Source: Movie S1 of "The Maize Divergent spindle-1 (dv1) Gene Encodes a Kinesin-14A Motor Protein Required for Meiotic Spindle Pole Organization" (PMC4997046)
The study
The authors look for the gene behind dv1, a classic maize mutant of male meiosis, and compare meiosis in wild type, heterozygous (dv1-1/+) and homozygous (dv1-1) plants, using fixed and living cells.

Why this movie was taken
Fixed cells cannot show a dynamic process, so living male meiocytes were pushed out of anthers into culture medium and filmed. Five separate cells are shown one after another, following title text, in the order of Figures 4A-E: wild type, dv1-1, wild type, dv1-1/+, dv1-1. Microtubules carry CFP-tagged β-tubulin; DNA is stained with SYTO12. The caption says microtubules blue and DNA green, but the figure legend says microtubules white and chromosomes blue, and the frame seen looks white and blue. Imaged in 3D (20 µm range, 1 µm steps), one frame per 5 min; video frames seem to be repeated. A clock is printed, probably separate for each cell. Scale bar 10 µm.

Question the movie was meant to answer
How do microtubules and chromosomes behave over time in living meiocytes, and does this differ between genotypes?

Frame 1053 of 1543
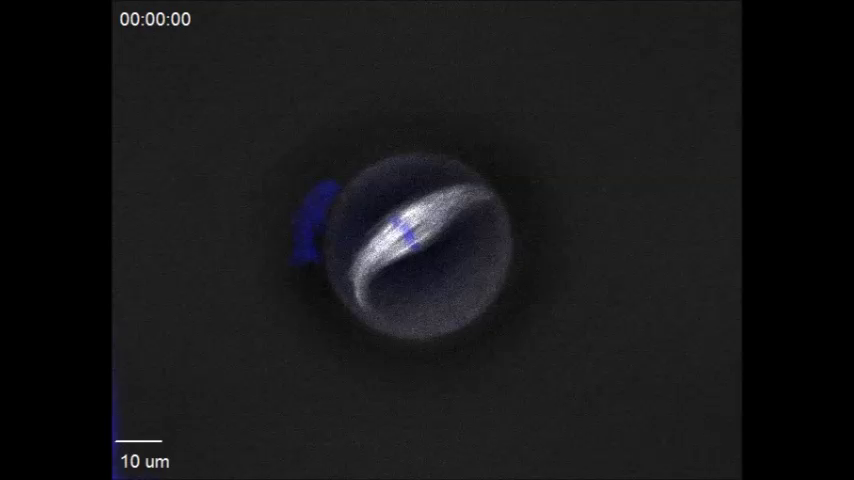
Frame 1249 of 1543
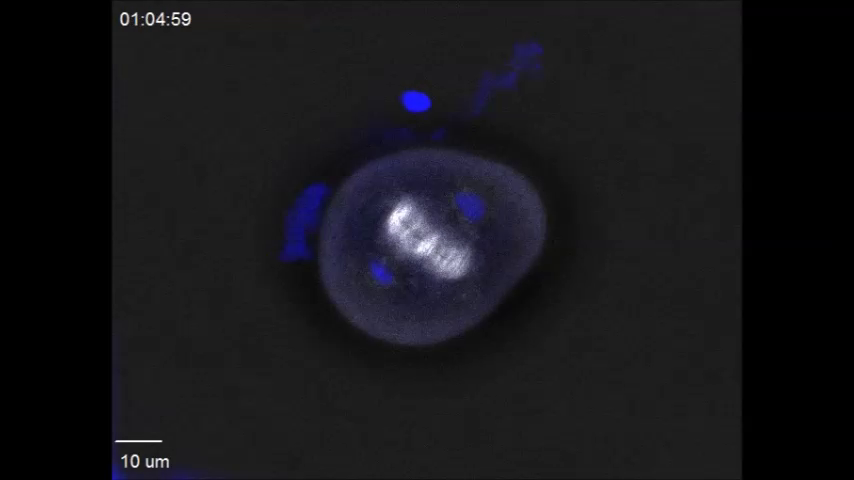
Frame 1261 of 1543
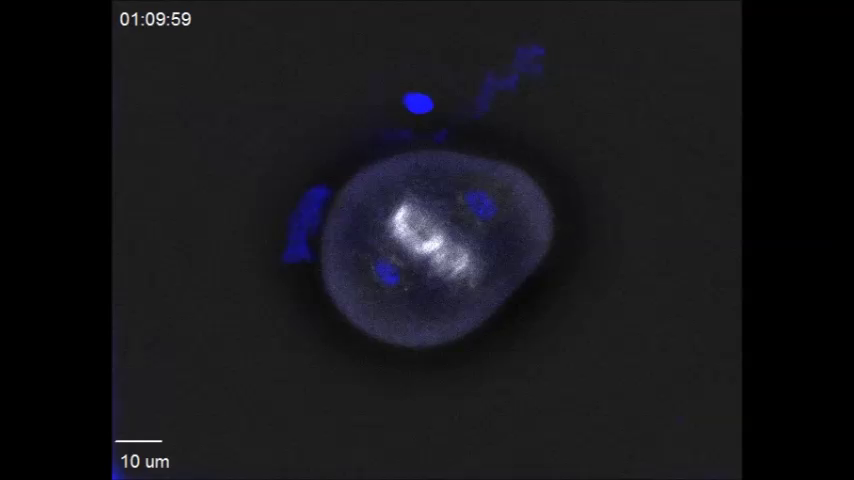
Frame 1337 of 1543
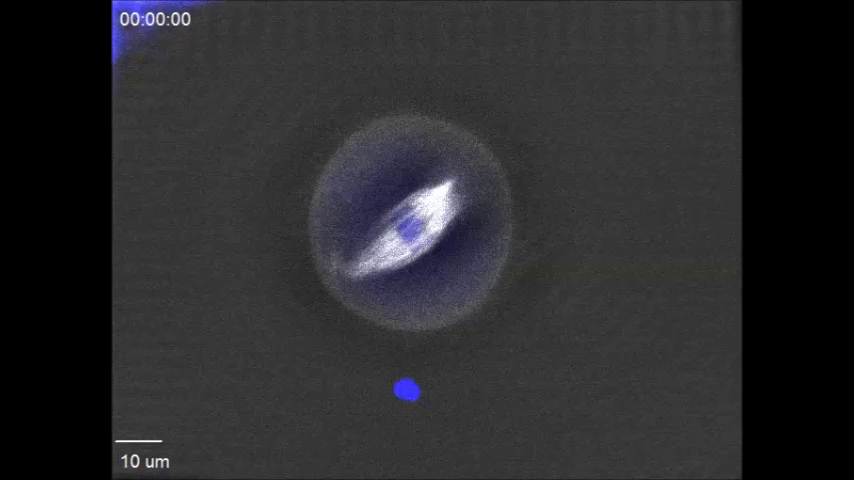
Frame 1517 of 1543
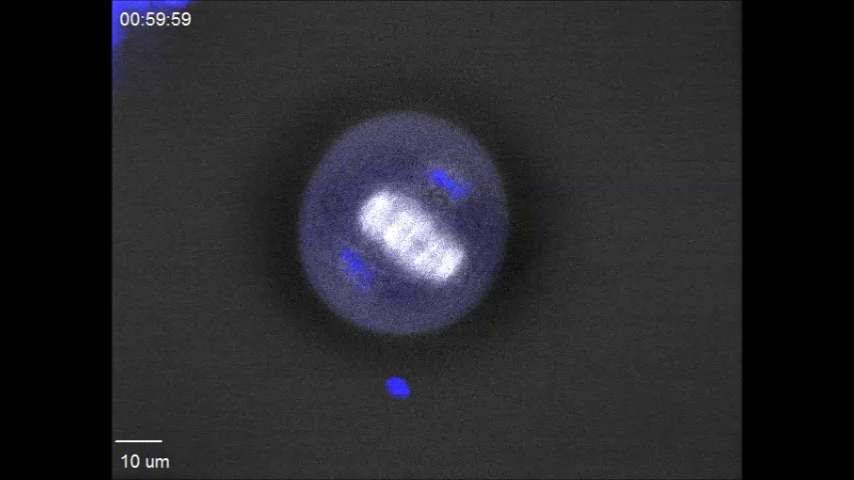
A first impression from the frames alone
Poles that looked nearly tapered in metaphase open during anaphase in dv1-1, when wild-type poles sharpen. Seen: the dv1-1 spindle is largely tapered at 0 min, splayed at one pole by 10 min and blunt at both by 15 min. In the wild-type cell both tips draw out to finer points just as homologues begin to part. Inference: the minus-end gathering lost in dv1-1 may matter most under anaphase load, with redundant crosslinkers hiding the fault in metaphase. Fixed metaphase cells would then underestimate the defect. This is a maintenance failure and differs from the first dv1-1 cell, whose poles were not seen to focus at all. Tilt at 0 min could exaggerate the early taper.

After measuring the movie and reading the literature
Mutant spindle ends stay broad during chromosome separation
In the one maize dv1-1 cell filmed through this step, neither spindle end narrowed as chromosomes separated, while four to six of six wild-type ends did; one mutant end probably opened, but this does not show that a finished pole was lost.

The claim that dv1-1 poles are first closed and then opened by anaphase needs three tests that cannot be run here: pole width in 3D, more dv1-1 cells, and removal of DV1 from a finished spindle. One dv1-1 cell, with two poles and four real images, is all there is.

Maize meiocytes lack centrosomes and use the kinesin-14 motor DV1 to gather microtubules into sharp poles. I measured width 5 um in from each tip. The lower mutant pole goes 3.9, 5.2, 7.0, 8.9 um over 15 min; the upper 7.9, 7.9, 9.1, 10.7 um. From 5 to 10 min the lower pole opens at 3 of 4 thresholds, and the upper is essentially flat. A brightness-weighted width close to the tips does not rise until 15 min. What is seen at 10 min is a dim side fan behind a persisting tip.

The comparison with wild type partly holds. At matched chromosome separation (11-15 um), 4 to 6 of 6 wild-type poles, depending on threshold, are narrower than before separation; 0 of 2 mutant poles are. Three results count against a specific late opening. Before separation the mutant poles lie within the wild-type range (4.7-8.8 um). Heterozygote poles also widen, 6 of 6 at one threshold, though they remain at or below 6.1 um. And 3 of 6 wild-type poles go blunt, over 8 um wide near the tip, in the last image measured.

The simplest reading is failure to sharpen. Wild-type poles narrow around anaphase onset; the mutant's do not, and chromosomes are then carried into broad ends. That is the paper's own account: this cell is Figure 4E, its pole never becomes fully focused before anaphase, and spindles of both genotypes look alike while loosely focused. Fixed metaphase cells already show a significant width defect, and Figure 3B shows a fixed dv1-1 early anaphase with wide, parallel fibres. Redundancy is also raised by the authors.

What the paper leaves out is pole width through anaphase. The opening of one of two poles is compatible with a holding role for DV1, but tilt could exaggerate its early taper: apparent spindle length grows by about 2 um before chromosomes part. The only other dv1-1 capture, in Movie S2, is meiosis II and starts in anaphase. A real maintenance test exists for dynein in worm oocytes. Widths in flat images are shown; cause, load and mechanism are untested.

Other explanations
1. Focus achieved, then lost under anaphase load: about 15%, and at 1 of 2 poles only. For: opening of the lower pole. Against: upper pole starts at 7.9 um; weighted width is flat to 10 min; heterozygote poles also widen (6 of 6) while staying slender; load was not measured.
2. Tilt or depth change exaggerates the early taper: about 12%. For: summed half-lengths grow from about 31 to 33 um between 0 and 5 min with no chromosome separation, and the outline changes shape. Against: length also grows in true anaphase. Cannot be excluded in flat images.
3. Threshold or display effect alone: about 3%. Saturation is at most about 0.2% of the crop from 0 to 15 min; the fan is visible by eye. But the lower-pole opening vanishes at the 30% threshold from 5 to 10 min.

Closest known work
Nearest: PMC4997046 (opened), same cell and the same defect, read as failed pole sharpening. Left as new: only an anaphase width series from one cell.
PMC9031645 (passages opened): live wild-type maize meiosis; poles focus in about 13 min; disassembly is slow, then a quick collapse. No dv1 cells in the passages read.
PMC8963883 (passages opened): removing dynein from finished C. elegans oocyte spindles splays poles; a true maintenance test, different motor.
PMC5614648 (passages opened): without kinesin-14, worm oocyte spindles are disorganized first and reorganize in anaphase, the opposite order.
PMC9380777 (passages opened): Arabidopsis kinesin-14A gathers spindle fibres in mitosis and is present in anaphase; no meiotic anaphase test.

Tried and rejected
Withdrawn from my first draft: that the upper dv1-1 pole was broader than wild type before separation (two poles of another wild-type cell reach 8.4-8.8 um), and that all wild-type poles end blunt (only 3 of 6 at 3 um).
Area-based opening angle: flat or falling in dv1-1 from 0 to 10 min, not discriminating, and broken at 15 min by a split mask. Width at 75% over central width: rises in wild type too, from about 0.5 to 0.96, because the midzone narrows. Checks used 5.3 px/um; the bar reads about 4.75, used for all absolute widths here. Curled heterozygote tips spoil straight-axis widths in some images (very large, very small or NA values). A check stopped on an empty slice and was rerun as a check. The first dv1-1 cell (4B) was not measured: it does not enter anaphase on film.

